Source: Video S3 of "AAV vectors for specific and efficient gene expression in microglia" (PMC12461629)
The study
The authors design adeno-associated virus (AAV) vectors intended to express genes in microglia, the brain's resident immune cells, using the mouse Iba1 promoter and microRNA target sequences. They test the vectors in C57BL/6J mice.

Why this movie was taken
It is part of the live imaging of cell shape. AAV carrying GFP was injected into the motor cortex; 3-4 weeks later, acute coronal slices (250-300 µm) were filmed by spinning-disk confocal microscopy at room temperature. GFP, shown as white on black, marks the cell's shape and is not a calcium sensor. This is a basal recording, with no ATP added. One panel. If Video S3, it is a single focal plane taken every 2 s and played 120 times faster than real time, so parts outside the plane are not seen; if Video S4, it is a projection of a z stack. No clock is printed. Scale bar 10 µm.

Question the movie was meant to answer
What do the GFP-labelled cells and their processes do over time without added stimulus?

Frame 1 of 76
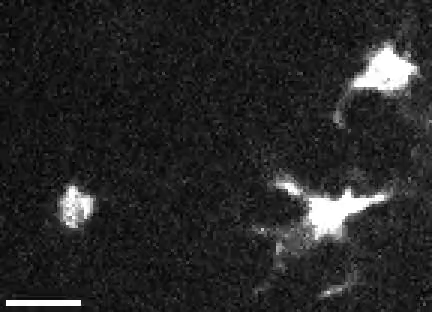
Microglia are the resident immune cells of the cortex, and here the AAV has made some of them express GFP, which fills the cytoplasm and so outlines the soma and its thicker branches. In the intact brain, each microglial cell holds its soma nearly still while actin-driven branches extend and retract over minutes, sampling synapses, vessels and debris. P2Y12 receptors steer the branches toward ATP leaking from damaged cells, whereas the THIK-1 potassium channel, not P2Y12, maintains ramification and resting surveillance (PMC5783715). No ATP is added here, so the recording tests spontaneous motility, although slicing itself injures tissue and releases ATP, and room temperature probably slows movement.

At the start, two cells look like microglia, with compact somata roughly 6-8 µm across. One sends a thin, curved process toward its neighbour; the other carries two stout primary branches, with fainter segments nearby that are probably its own or another cell's branches passing through the focal plane. Their arbors look sparse, but fine or out-of-plane branches would be missed. The third labelled body stands apart, about 5 µm wide, with an uneven interior and no visible processes. Its darker pockets could be vacuoles or phagosomes. It may be the swollen end of a branch whose parent cell lies out of view, a rounded, amoeboid cell, the edge of a deeper soma, or a cell fragment; whether it moves should help decide.

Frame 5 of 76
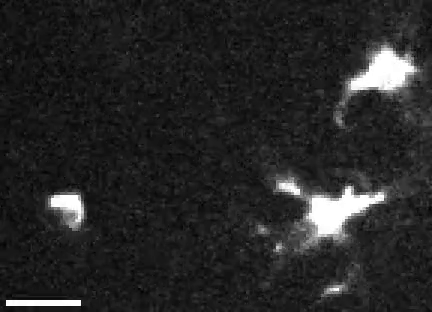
The isolated body is actively changing shape, which favours living, motile cytoplasm over an inert fragment, although this alone cannot tell a small amoeboid cell from the swollen end of a branch. Its mottled GFP resolves into a thick crescent along two sides while the dimmer pocket shrinks, and the body shifts about 1-1.5 µm away from its two neighbours, pushing out a blunt corner on that side. The neighbouring somata hold still, so slice drift cannot explain this. Actin assembly at the advancing edge with myosin contraction elsewhere would probably move cytoplasm this way. The dim pocket could be a vacuole or a thin part of the structure. A body rolling or moving through the focal plane could look similar, and GFP alone does not prove that it is microglial.

The two branched cells keep their main arbors, including the curved process, as surveying microglia typically do. Near the lower one, several fine segments fade and a faint arc appears beside a stout branch; these could be retraction and extension, or thin branches crossing the focal plane.

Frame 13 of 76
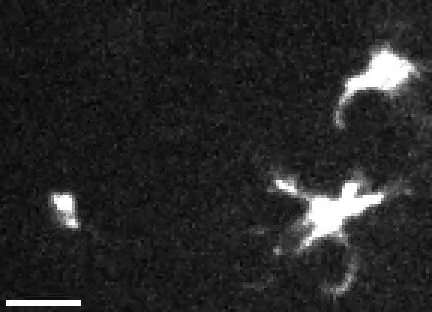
The lower microglia is remodelling its branches around a stationary soma, as expected of surveillance without added ATP. A short stub beside its stout branch thickens and lengthens by about 1-2 µm, while the opposite side of the soma forms a sharper point. Actin polymerisation probably drives these protrusions. Below the soma, an isolated segment gradually becomes continuous with a curved process reaching back toward the cell, so it is probably this cell's own branch. Its far end dims as the middle brightens, which suggests tilting through the focal plane or cytoplasm redistributing more than simple tip growth. The upper cell keeps its curved process, now thicker near its base.

The isolated body first forms a ring around its dim pocket and briefly puts out a thin, filopodium-like spike, then loses both and narrows to about 3.5 µm. The pocket therefore was not simply shrinking, and the earlier shift has not become sustained migration. The ring might be a macropinocytic or phagocytic cup, but no cargo is visible, and part of the body may be leaving focus.

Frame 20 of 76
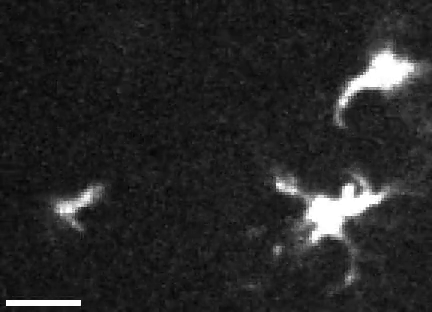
The isolated GFP-labelled structure is now behaving more like the motile end of a microglial branch than a whole cell. Its compact mass breaks into three lobes around a dim pocket, flattens into a wedge, then opens into a V: one arm reaches about 6 µm toward the neighbouring cells, while a thinner arm extends and then shortens. A fine spike also appears briefly on the far side before the wedge forms. No part in focus is now wide enough to hold a nucleus, so a whole amoeboid cell looks less likely; the soma probably lies outside the plane. Cytoplasm seems to move from the central mass into the arms, probably behind actin-driven protrusion, although tilting through focus could contribute. No target is visible.

The lower microglia both extends and retracts branches around a fixed soma. A fine arc becomes distinct beside its short stub, while its opposite point pulls back by about 1-1.5 µm and the hooked end of its lower process fades. The upper cell's curved process keeps its length but thickens further and brightens, so more cytoplasm is entering it, or the process is settling into the focal plane.

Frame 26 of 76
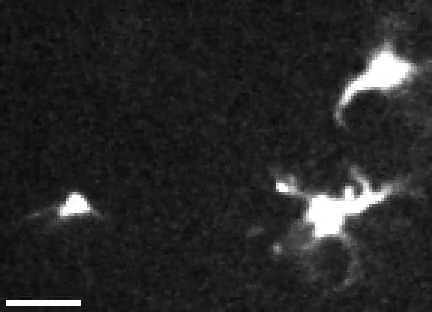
The isolated GFP-labelled structure is pulling its spread arms back into a compact mass. Cytoplasm gathers first in the arm that pointed toward the neighbouring cells, while the old junction of the V dims. That arm then shortens and thickens into a bright wedge about 4.5 µm wide. The structure's centre swings almost 1 µm toward the neighbours and comes back, so it has compacted without net travel. Actomyosin contraction could drive this, though the brightening may partly be re-entry into focus. A hair-thin process then persists on the far side, changing angle, with a shorter one opposite; these could be filopodia or thinned retraction fibres. The regained bulk does not by itself require a cell body, because in another basal recording of this study lobes of this size reshape on thin stalks, but a small amoeboid cell remains possible.

The lower microglia trades branches around its fixed soma. The fine arc beside its stub thickens into a distinct branch as the stub shortens slightly, and the soma's lower point withdraws, leaving a faint veil that may be a thin lamella or out-of-focus cytoplasm. Its lower process dims further. The upper cell's curved process is at its fullest midway and then starts to thin, so each cell remodels on its own course.

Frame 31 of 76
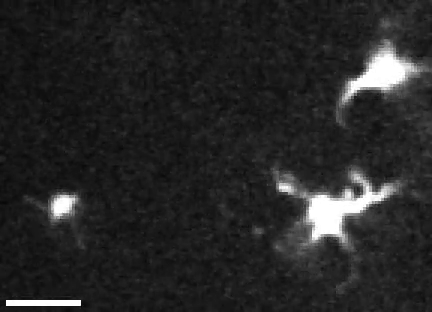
The isolated GFP-labelled structure rounds up while exploring with new fine processes. Its wedge briefly elongates, then compacts to about 3.5 µm across and shifts about 1.5 µm away from the neighbouring cells. This undoes the shift toward them made when the V opened, so it looks more like back-and-forth movement than directed migration. The short neighbour-side process fades, the far-side one breaks up and reappears at a new angle, and late in the interval a separate hair-thin process about 4 µm long appears below. Actin-based filopodia probably extend while cortical contraction rounds the body, though fine processes may also swing into focus. Whether it is a small cell or a branch ending remains unresolved.

The lower microglia keeps its soma in place while its branches remodel. The newer branch beside its stub curls at the tip as the stub dims, and the branch on the opposite side gains a fine tip. Its lower process thins beyond a thicker base, suggesting partial retraction or loss of focus. The upper cell's curved process keeps its course but thins and dims, most clearly toward its tip, so the cytoplasm that filled it earlier is draining back or the process is tilting out of focus.

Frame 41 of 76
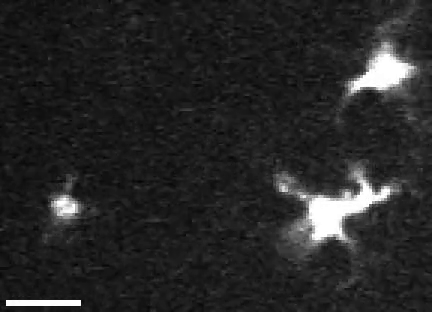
The isolated GFP-labelled structure keeps cycling between shapes without travelling. It elongates toward its neighbours with fine processes at both ends while the process below shortens and disappears. It then draws into a teardrop, dims and spreads into a mottled body with three corners, and finally compacts to about 4 µm around a small dim pocket, with a new 2-3 µm process on another side. Its centre moves about 1.5 µm and returns, so local actin protrusion and contraction probably cancel out. The recurring pocket fits a vacuole or membrane fold, and its identity remains unresolved.

The lower microglia holds its soma still while its curled branch opens into a fork. The opposite branch loses its fine tip and ends in a bulb with a briefly dim centre, perhaps a folded or cup-like tip.

The upper cell's curved process goes on thinning, losing more than half its remaining signal, while a branch on the opposite side of the soma becomes clearer. The lower cell's curved process stays faint without dimming further, so a uniform focal shift explains the change poorly; the upper cell is probably redistributing cytoplasm between branches, or its arbor is tilting.

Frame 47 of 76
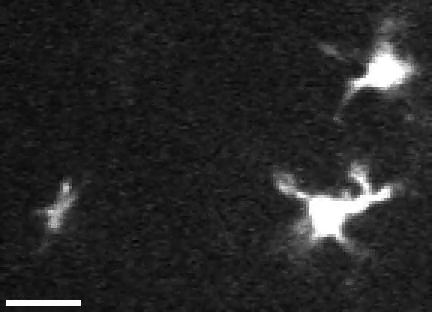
The isolated GFP-labelled structure spreads from a compact body into a thin branch-like form. Its dim pocket closes first, so it was probably a transient fold or vacuole. The body then stretches along the line of its two fine processes, ending as an uneven strand about 7 µm long and 2 µm wide with a side spur. The process toward the upper cell fades as the body extends that way, while the opposite one lengthens, so cytoplasm may be moving along paths that thin protrusions opened. No part in focus could hold a rounded nucleus, which again favours a motile branch ending, although dimming could mean that bulk has left the plane.

The upper microglia's curved process stays thin and faint, so it has not yet refilled. Meanwhile a separate fine segment brightens beyond its soma and nearly connects to it, probably its own branch. The lower cell's distal process fades, and its bulbous tip loses its dim centre, while its fork persists around a still soma. One branch gaining signal as others stay weak or fade fits local redistribution or tilting better than a uniform focal shift.

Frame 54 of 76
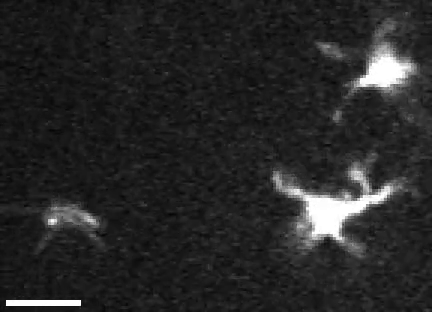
The isolated GFP-labelled structure is redirecting its protrusions around a fixed point. A side spur toward the neighbouring cells grows to about 3-4 µm while the original strand shortens. The active arm then turns past them, leaving an arch about 7 µm wide with fine processes at both ends; a thin far-side process appears midway and mostly fades. Throughout, a bright spot about 1 µm across stays within roughly 0.5 µm of the same place. It may be an adhesion-held knot of cytoplasm, or a branch running vertically through the focal plane. The latter would put the soma out of view and strengthens the motile-branch reading. Actin probably builds new arms as older ones withdraw, though pivoting could also contribute.

The lower microglia slims its bulbous tip, and its fork gains a faint extension. The far part of its curved lower process is now lost from view, but the stump at the soma brightens, thickens and ends bluntly as the soma stays put, so cytoplasm may be gathering at the base of a withdrawn branch.

The upper cell's curved process thins at its base and gains a small terminal swelling, perhaps redistributed cytoplasm, while the separate segment still has not joined the soma.

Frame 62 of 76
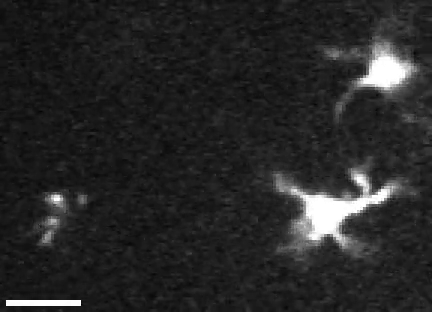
The isolated GFP-labelled structure withdraws its arch, gathers its cytoplasm and sends it out along a new axis. The thin far-side process first flares to about 5 µm in a single frame and is gone two frames later, while the arm nearer the other cells slims, brightens at its tip and shortens. Its bright end draws up beside the older spot, and the two almost merge into a compact mass about 2-2.5 µm wide. The mass then reopens into a chain of beads, while a fine process points toward the upper cell and soon fades to a separate dot. The original spot stays within about 0.5-1 µm of its place throughout, supporting an anchored or vertically running branch. Actomyosin probably reels in the old arm; the beads could be cytoplasm bunched along thin links, or a winding branch crossing the focal plane. Degeneration could also bead it.

The lower microglia's fork loses its faint extension, while the veil beneath its stationary soma spreads and the blunt stump of its lower process becomes diffuse. The upper cell's curved process evens out as its terminal swelling goes. Its separate segment becomes briefly continuous with the soma through a faint bridge and then breaks into a segment and a dot, good evidence that it is this cell's own branch.

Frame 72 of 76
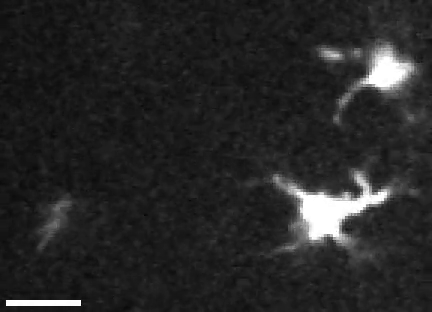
The isolated GFP-labelled structure gathers cytoplasm at one end, then spreads back into a thin, branch-like strand. Its beads first reconnect, with the brightest knot at the end away from the upper cell, while the opposite end sends out a fine crosswise process that collapses to a dot. The knot then moves about 1 µm inward and settles at the site the bright spot has held since the arch formed, and the structure becomes a dim strand about 8 µm long. This reversible beading argues against degeneration. A local bright point survives near that site in almost every frame, even as the arms change, so an anchored or vertically running branch remains the better reading. In-focus signal roughly halves while the upper cell's segment brightens, so bleaching is unlikely and cytoplasm is probably leaving the plane, perhaps drawn back along that branch.

The lower microglia remodels fine protrusions around a still soma. The branch facing the isolated structure briefly broadens, then slims and gains a faint thread at its tip, while part of the veil condenses into a thin process. The stump of its lower process stays diffuse, and an extension of the fork comes and goes.

The upper cell's separate segment doubles in brightness with a dot bridging toward the soma, and its curved process begins to refill.

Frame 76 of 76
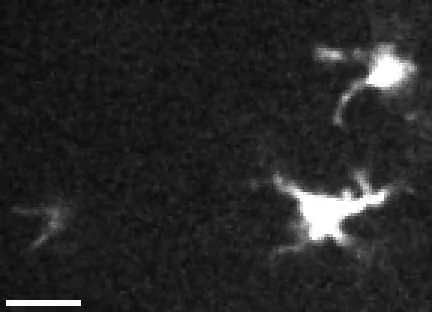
The isolated GFP-labelled structure reopens into a V by adding a thin arm pointing away from the other two cells. Roughly 4 µm of this arm appears within a single frame; its visible reach then wavers by 1-2 µm, with a dimmer, shorter frame before the last, so continued growth is not clear. If frames are 2 s apart, the first step would be about 120 µm/min, some fifty times the mean tip speed of about 2.4 µm/min measured in other slices (PMC4634193). The arm therefore probably swung into focus or filled with cytoplasm along an existing thread, unless the frames are further apart. A bright point flickers on near the earlier fixed spot where the arms meet. The structure ends dim and far too thin to hold a nucleus, again favouring a branch ending, though its parent cell remains unseen.

The lower microglia briefly blunts the branch facing the isolated structure, then tapers it, while the veil beneath its still soma spreads and fades and the stub beside its fork thickens slightly. The upper cell's curved process brightens a little, and its segment still lacks a solid link to the soma.

Across the recording, the two somata stay put while their branches remodel locally and reversibly, consistent with basal surveillance and without convergence on a shared target.

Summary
Microglia survey cortex by keeping the soma in place while actin-driven branches extend and retract. Here AAV-delivered GFP outlines two cells doing this without added ATP. No clock is printed: 76 frames would span about 2.5 min at 2 s per frame, but the changes are so large between frames that the true interval may be longer, so I give frames.

The lower microglia remodels clearly. A fine arc appears beside its stub by frame 5, is a distinct branch by 26 and a fork by 41, and persists to frame 76. Its long curved process is continuous with the soma by about frame 13, fades from about frame 20, and is reduced to a stump by 54.

The upper cell's curved process fills to its thickest near frame 23, drains to a thin thread by frames 41-54, and partly refills by 76. A separate segment appears from about frame 43, links faintly to the soma near frames 58-61, and keeps brightening, so it is probably this cell's own branch.

The isolated structure changes most, from a 5 µm body to a V (frame 20), compact again (frames 31 and 41), an arch (frame 54), beads (frame 62) and a dim V (frame 76). Its in-focus signal falls by more than 80%. It is probably a branch ending, but a small cell is not excluded.

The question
The movie answers this partly. Without added stimulus, both branched cells keep their somata in place and their main branches recognisable, while finer processes grow, shrink, fork, fill and drain independently. Frames 1, 20, 41, 54 and 76 show this best; the isolated structure changes fastest in frames 13-26 and 41-62. I saw no sustained migration and no convergence on a target.

If this is a single plane, focus changes can mimic growth or retraction, so rates and total surveillance cannot be measured reliably. One branch often gains signal while others lose it, which argues against a uniform focal shift but not against local tilting. This field alone, without ATP, cannot show how typical the motility is, and slicing may itself release ATP. GFP alone does not prove microglial identity.

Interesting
1. The isolated structure repeatedly gathers and spreads without travelling far, and from frame 50 to the end a bright point recurs within about 0.7 µm of one site while arms swing around it. That fits a branch running vertically through the plane or an anchored knot. In another basal recording of this study, lobes of similar size reshape on thin stalks. The shape change is certain; the identity is not. Fast z stacks with a nuclear dye, then Iba1 and P2Y12 staining, would find its soma and identify it.

2. Dim pockets open and close within that structure (frames 5-47), and the lower cell's branch tip shows a similar dim centre near frame 41. They could be macropinocytic or phagocytic cups, vacuoles or folds. My confidence is low. Fluorescent dextran, a membrane dye and a macropinocytosis inhibitor would help separate these.

3. Signal moves between branches of the same cell: the lower cell's stub and curved process fade as its fork forms (frames 13-41), and the upper cell's curved process drains (frames 23-54) as its separate segment appears. Branches might compete for actin, membrane or cytoplasm. My confidence is low because tilting through focus could explain part of this. Volumetric imaging with an actin reporter could test whether gains and losses are coupled within cells.

